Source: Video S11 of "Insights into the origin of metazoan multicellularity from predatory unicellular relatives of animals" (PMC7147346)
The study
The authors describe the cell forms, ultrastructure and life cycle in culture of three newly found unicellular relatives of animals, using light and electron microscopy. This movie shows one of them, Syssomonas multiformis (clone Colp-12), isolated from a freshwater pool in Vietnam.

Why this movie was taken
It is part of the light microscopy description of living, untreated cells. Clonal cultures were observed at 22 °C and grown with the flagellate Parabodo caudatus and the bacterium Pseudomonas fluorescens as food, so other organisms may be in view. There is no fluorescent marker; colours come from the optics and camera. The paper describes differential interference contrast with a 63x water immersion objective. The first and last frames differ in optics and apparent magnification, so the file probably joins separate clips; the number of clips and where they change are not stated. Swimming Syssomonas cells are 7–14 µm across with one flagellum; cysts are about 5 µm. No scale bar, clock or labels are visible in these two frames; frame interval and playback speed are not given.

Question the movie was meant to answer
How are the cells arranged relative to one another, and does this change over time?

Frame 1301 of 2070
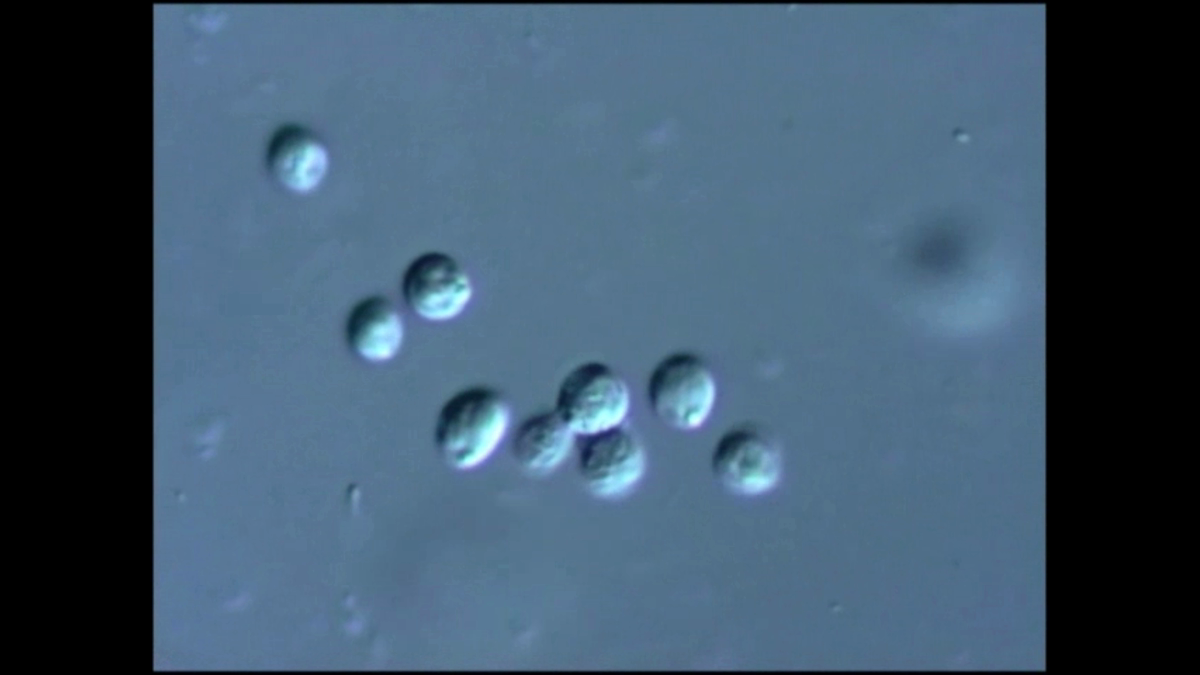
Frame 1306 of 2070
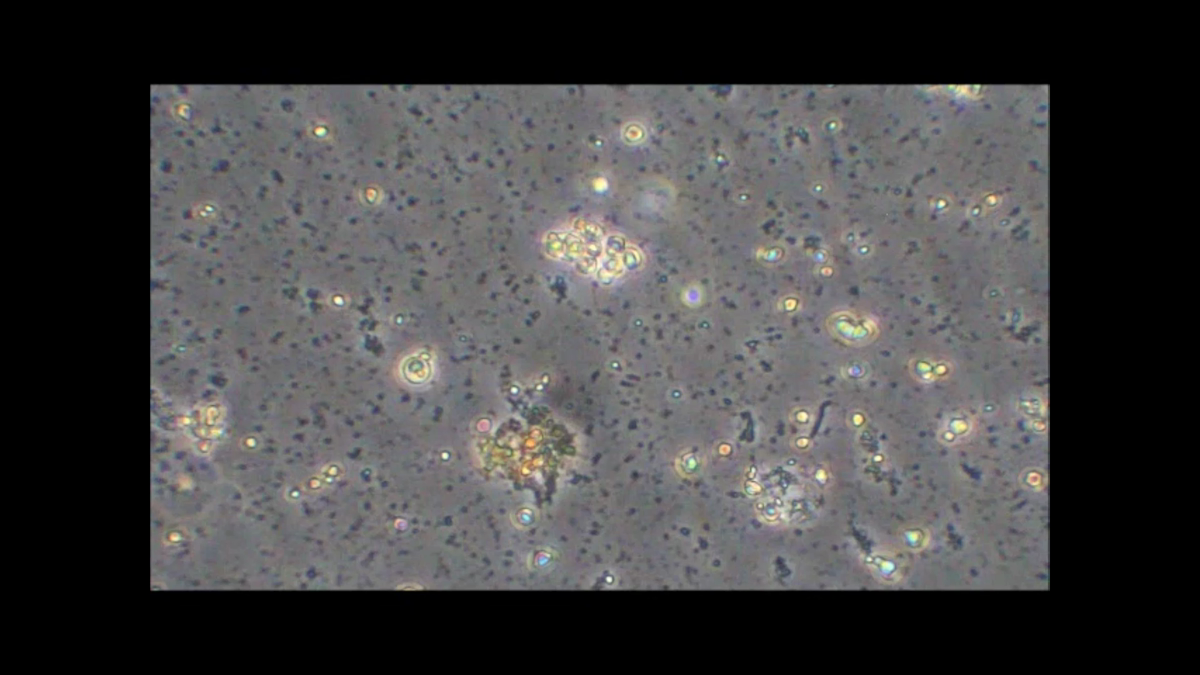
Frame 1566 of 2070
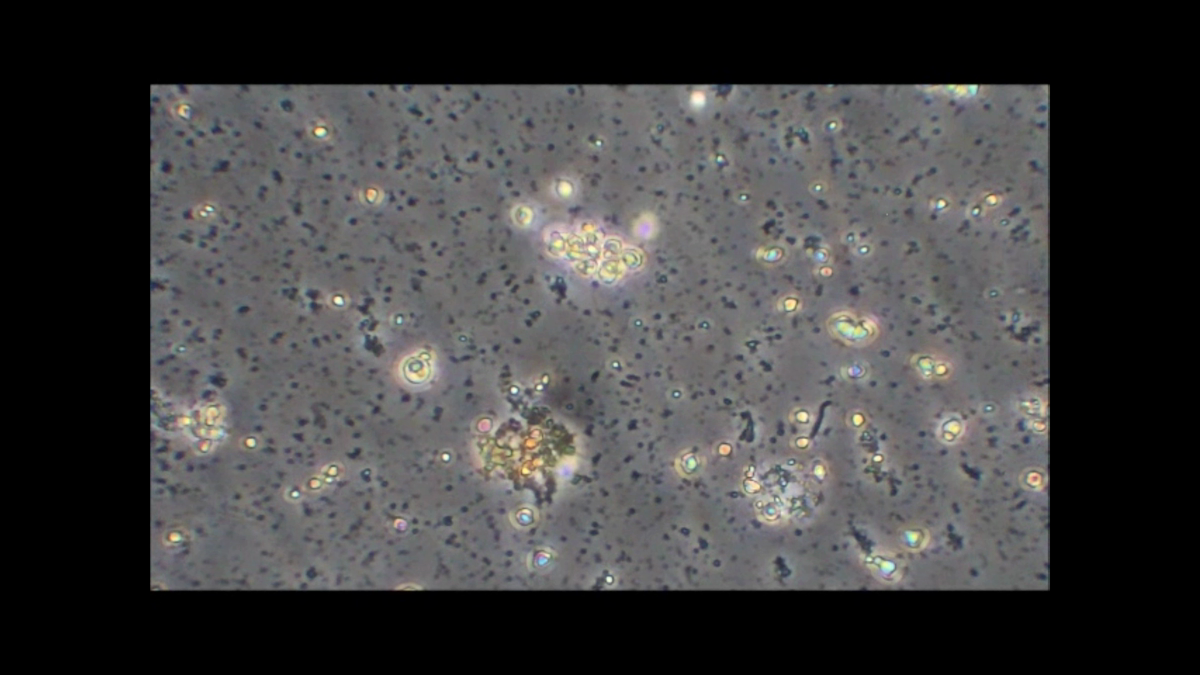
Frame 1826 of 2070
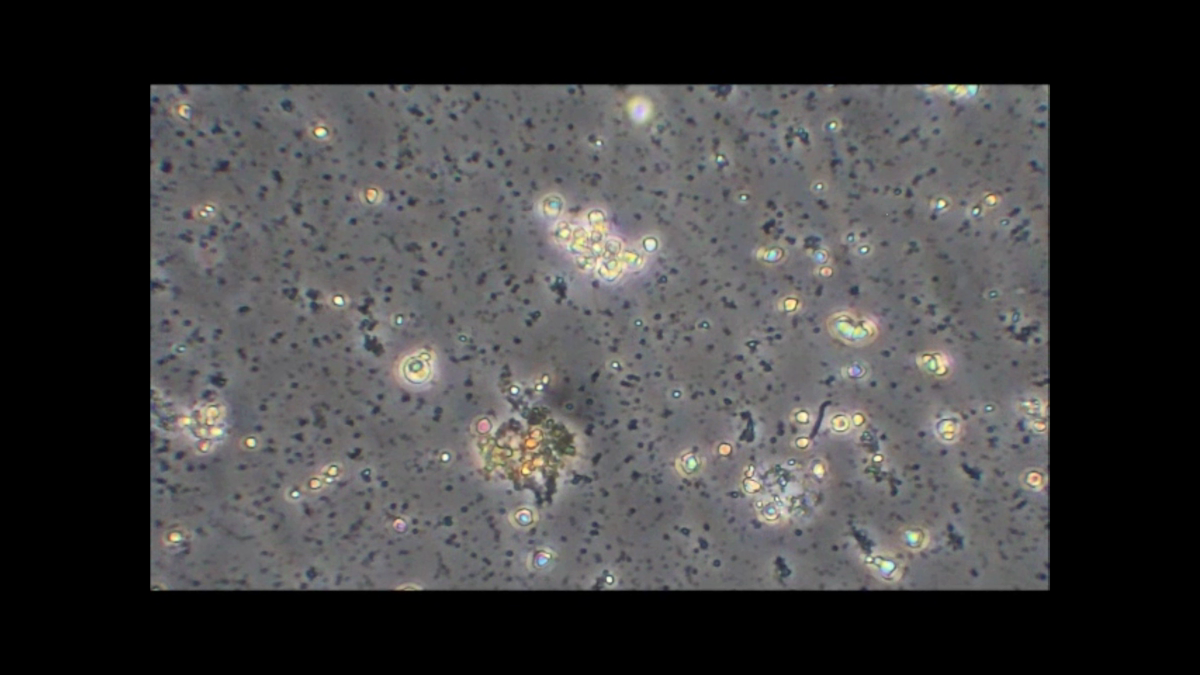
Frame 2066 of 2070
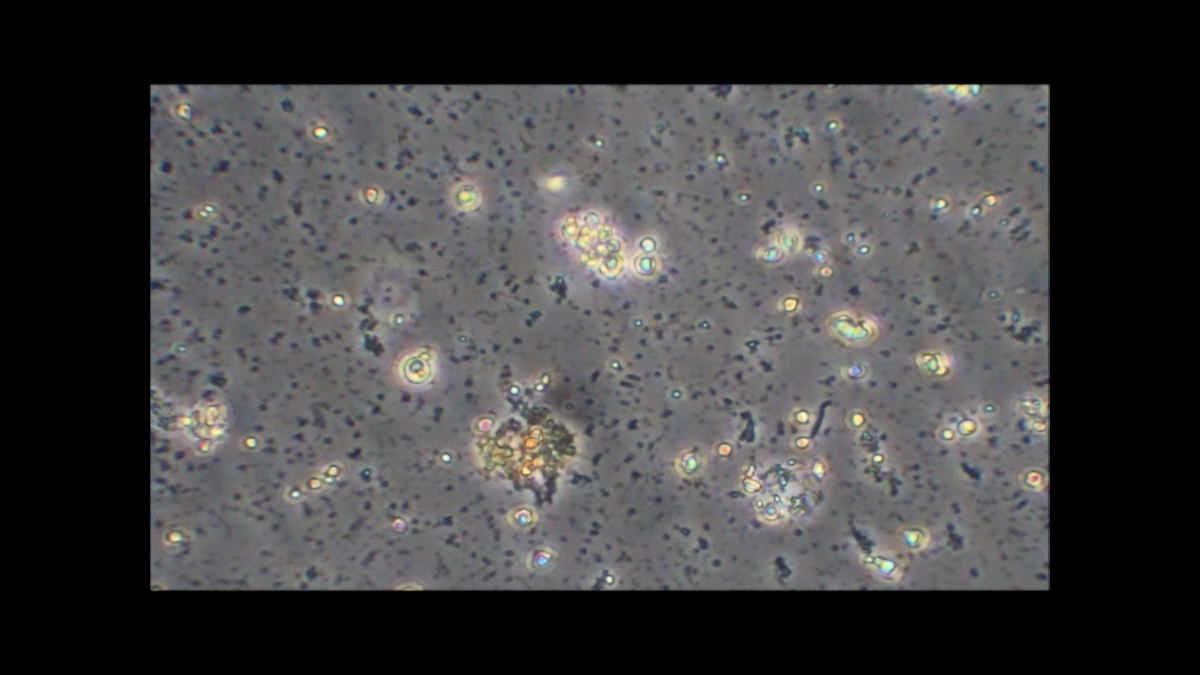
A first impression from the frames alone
Aggregate has a stable core and an exchanging rim with frequent visitors. Seen: the core keeps its form while visitors change around it (1358, 1535, 1566, 1771, 1948). Notes record a swimmer joining the upper edge near 1580 and staying, and a marginal member moving clear between about 1993 and 2033. Inference: cells with more contacts may be held longer, and the aggregate may attract swimmers. The same few swimmers returning could explain the traffic, and the core may differ for other reasons, such as age or substrate attachment.

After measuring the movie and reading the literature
Swimming cells crowd and join a cell clump
In one clip, free-swimming Syssomonas cells crowd around a clump of their own kind and one is seen to stick and stay, as the authors already describe; the clump shows no fixed core, because its inner pattern shifts throughout.

First, what could not be tested. There is one aggregate in this clip, and no killed or size-matched aggregate and no labelled cells. The cause of the crowding and the idea that contacts hold cells therefore remain untested. A slowing of swimmers near the clump, measured here, failed to repeat in two other movies.

The second clip shows an irregular clump of Syssomonas, a single-celled predator related to animals, with others swimming past. The first reader saw a steady core, a changing rim and many visitors, and proposed that the clump attracts swimmers and holds well-connected cells longer.

The visitors are real. The field does not drift and the clip has no cuts. Moving cells cover 8.0% of a ring around the clump, against 0.4-1.0% around five other objects, and 0 of 300 random rings came close. The crowding repeats in Video S13 (0 of 300 random rings as high) and more weakly around a feeding group of a related species in S14 (5 of 300).

One swimmer reaches the upper edge near frame 1580 and is still there at the end. One right-hand member moves outward between about 2001 and 2025 but stops beside the clump. So there is one join and no completed departure.

The steady core is not confirmed. The inner pattern changes gradually until it matches its starting state no better than unrelated clusters do, even with turning allowed, while debris barely changes. The cells seem to shift around each other. I did not follow them singly, so whether inner cells were replaced is unknown. In Video S16, on a related species, the inner cells leave as well.

Attraction is the better half of the reading, and it is already published. The authors write that merging cells attract others, which swim near aggregates, try to attach and sometimes succeed, so that aggregates grow, reversibly. Their life-cycle scheme has arrows both ways between swimmer and clump, and other figures show the same around prey and starch. Steering towards the clump was not shown: net inward movement was not distinguishable from zero in 9 of 9 comparisons. Returning swimmers and hidden food remain possible contributors.

In this clip swimmers advance about half as far per step near the clump under 5 of 5 tracking settings. But S14 gave the opposite sign and S13 no clear difference. I treat it as probably local or a sampling effect.

Overall: real crowding and one join, already in print; the stable core fails; the mechanism is open.

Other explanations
1. The same few swimmers return (about 60% as a contributor; not exclusive). For: 3-12 exit-and-return events within track fragments; one cyan-centred cell lingers along the left and upper rim at about 1765-1890, identity by eye. Against as the whole story: 14 inward crossings, although fragments cannot rule out repeats.
2. Hidden food in the clump, dead prey or starch (about 35%; changes the cause, not the pattern). For: the paper shows attraction to joint feeding and to starch druses; S14 crowding is around a labelled dead prey cell; clump cells are bright and granular. Against: the authors label it an aggregation of Syssomonas cells and no prey is visible.
3. Passive trapping by any obstacle (about 10%). Against: debris of similar width 0.40% against 8.0%.
4. Speed difference is a tracking or sampling artefact, or peculiar to this clip (about 65%). For: it fails in 2 of 2 other movies; 4-frame steps shorten zigzag paths; blurred fast swimmers link less well. Against: 5 of 5 linking settings agree in this clip.
5. Focus or overlays causing the crowding (under 5%). Against: label-free frames.
6. Focus, overlap or passing cells causing the whole loss of core correlation (about 20%). Against: attached objects keep 0.84 or more; kymograph bands shift sideways.

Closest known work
PMC7147346 (source; passages opened) is the nearest. Same: organism, movie, and the statement that cells swim near aggregates, attach, and make them grow, reversibly. Left over: numbers for the crowding against debris, and the failure of the stable-core reading.
PMC12422584 (passages opened): Capsaspora crawls faster in response to prey proteins, in a density-dependent way. Same theme in a related protist; crawling, and speeding up.
PMC13366479 (passages opened): Ministeria vibrans forms large stable aggregates; no swimmers exchanging at a rim in the passages read.
PMC3870316 (not opened; title and abstract opening): regulated aggregation in Capsaspora.

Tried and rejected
Stable core: rejected. Contact-number retention: untestable with 1 joiner and 1 partial leaver, which do not favour it. Slower swimming near aggregates as a general rule: failed in S13 and S14. Directed inward swimming: not detected, 0 of 9 comparisons. Cuts and drift: excluded. Overlay text: masked and checked in label-free frames. The first detection script gave no output and was replaced. Searches for a kinesis near aggregates found no match.

